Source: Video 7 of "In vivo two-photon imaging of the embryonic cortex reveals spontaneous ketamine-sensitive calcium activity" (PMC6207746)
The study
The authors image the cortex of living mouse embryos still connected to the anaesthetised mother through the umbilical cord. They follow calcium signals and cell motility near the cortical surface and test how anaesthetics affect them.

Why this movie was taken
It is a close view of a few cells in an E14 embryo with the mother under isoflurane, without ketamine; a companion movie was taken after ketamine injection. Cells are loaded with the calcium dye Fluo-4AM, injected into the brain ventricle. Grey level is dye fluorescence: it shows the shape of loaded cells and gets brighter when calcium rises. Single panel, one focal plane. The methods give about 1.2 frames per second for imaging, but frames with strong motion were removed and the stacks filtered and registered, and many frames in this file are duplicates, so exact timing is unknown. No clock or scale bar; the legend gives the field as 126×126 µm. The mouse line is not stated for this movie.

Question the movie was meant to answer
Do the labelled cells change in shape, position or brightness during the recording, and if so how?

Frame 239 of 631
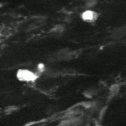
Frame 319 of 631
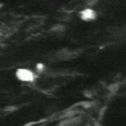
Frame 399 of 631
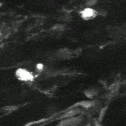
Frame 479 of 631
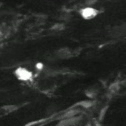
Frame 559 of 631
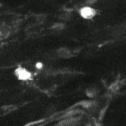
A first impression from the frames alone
Brief calcium-like transient in a branched process that meets the motile cell. Seen: the process and its fine branches brighten around 357-361 and fade by about 379, while its form and the nearby dim cells stay much the same. It is the most transient-like event in the movie, and it occurs under isoflurane. Inference: it may be a local calcium signal in a neuron or glial process. Its closeness to the irregular cell makes contact signalling possible, but one event cannot show it.

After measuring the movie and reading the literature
Brief calcium flash in a branched process
In the living embryonic mouse cortex, one dim branched process beside a shape-changing cell brightened once for about ten seconds; the flash is real and probably a calcium signal, but the authors already plotted it as the spike of an 'immobile cell'.

One event in one process is the whole data set. No z-stack, second colour or cell marker exists for this recording, so a small local focus shift and the identity of the cell cannot be settled.

A faint branched process lies below and to the right of a bright, shape-changing cell. The flash the first reader saw is real. The process brightens by 23% overall and 45% at its branch point, peaks at frame 357 and is back at baseline by about 381, while seven other structures change by -4 to +5%. None of 120 control boxes of the same size matches it at any time, and the process itself never exceeds 5% otherwise.

A calcium rise is the best reading, about 85%. The stalk keeps its width while its signal rises by 40% and falls again, and its shape correlates 0.94-0.95 with its own image before and after. The half-width of about 10-11 seconds is common in the paper's own distribution and its E14 baseline movie. Against this, the process becomes 22% sharper while neighbours change by 0-6%, the local background rises 3%, and the fine tips move. A thin object that brightens would also look sharper and spread some light, but these measurements leave about 12% for a local shift into focus.

The idea that the motile cell triggered the event is untested as a mechanism and gains no support here. The bright cell body does not approach: its edge is 13.5 pixels from the stalk at frames 345 and 357. The rise is weakest next to the cell, and the cell's own slow brightening peaked about 96 frames earlier. Contact through its dim mesh remains possible. I withdraw an earlier claim that the rise travels inward: the stalk lags the branches by about four frames, but timing nearest the cell is too noisy to order.

The paper already shows this event. Figure 8b circles this process as the 'Immobile cell' and Figure 8c plots its single spike at the same relative time; I reproduced both traces. The text uses the pair to say that immobile cells have faster, sharper spikes, while the figure title says the opposite. No soma is visible in the circle, so 'cell' is an inference.

Brief spikes are known in Cajal-Retzius neurons of E15 explants, and contact-evoked dendritic responses in postnatal cortex. Only the brightness profile along this single process is left unreported, and it carries little weight.

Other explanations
1. Local axial shift of the process into focus, about 12%. For: sharpness rise of 22%, moving tips, stalk shift of up to 0.2 px. Against: constant stalk width, recovery of shape and brightness, no comparable second event. A sharpness rise also follows when a thin object brightens over fixed background.
2. Whole-field motion, focus, laser or registration artefact, below 2%: neighbours change by -4 to +5%, and 0 of 120 boxes match.
3. Contact from the irregular cell as the trigger (a cause of the calcium rise, not an alternative to it), about 4%. For: they lie next to each other; the onset near the cell is too noisy to rule out an early start there. Against: no new approach of the bright body: edge-to-stalk distance 13.5 px at 345 and 13.5 at 357, and its lower part is stable, 42 -> 41 px; amplitude is smallest nearest the cell; the cell's own brightening peaks about 96 frames earlier. Its dim lacy mesh lies near the process as early as frame 21, but contact by mesh too dim to threshold is untested.
4. Glare from the saturated cell, below 1%: its ROI does not rise then.

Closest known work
Nearest: PMC6207746 (opened), the same event in the same movie, Fig. 8b,c. What is left as new is only the profile along the process (strongest at the branch point, weak near the motile cell), n = 1.
PMC10455361 (opened passages): E15 explants, identified Cajal-Retzius neurons spike at 1.82 F/F0 for 0.60 min. Same layer and kind of event; identified cells, ex vivo, 9-s sampling.
PMC4701926 (opened passages): same group's in vivo embryo method; laser-evoked waves, not one process.
PMC5007295 (opened passages): microglial contact evokes local dendritic calcium responses, then filopodia, at P8-P10, both partners labelled. Here cells are unidentified and no new contact was measured.
PMC4061854 (search result only, not opened): slow calcium waves in growth cones in culture.

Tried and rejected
Rejected: field-wide focus or brightness change, registration jump, repeated frames, glare. Withdrawn from my first report: that the event begins distally and moves inward. In nine bins the stalk is late, but the bins nearest the cell are not measurably so, and single points near the cell (348.7, 350.2) are as early as distal ones (348.2-353.2). Contact trigger: no change in edge distance of the thresholded cell. The first scan of other movies was dominated by edges, surface motion and drift and is not used. In Video 8 after frame 140 the same scan gives a maximum of +40% with 99th percentile 0.26, against 0.30 in Video 7; moving cells contribute, so nothing is claimed about ketamine.

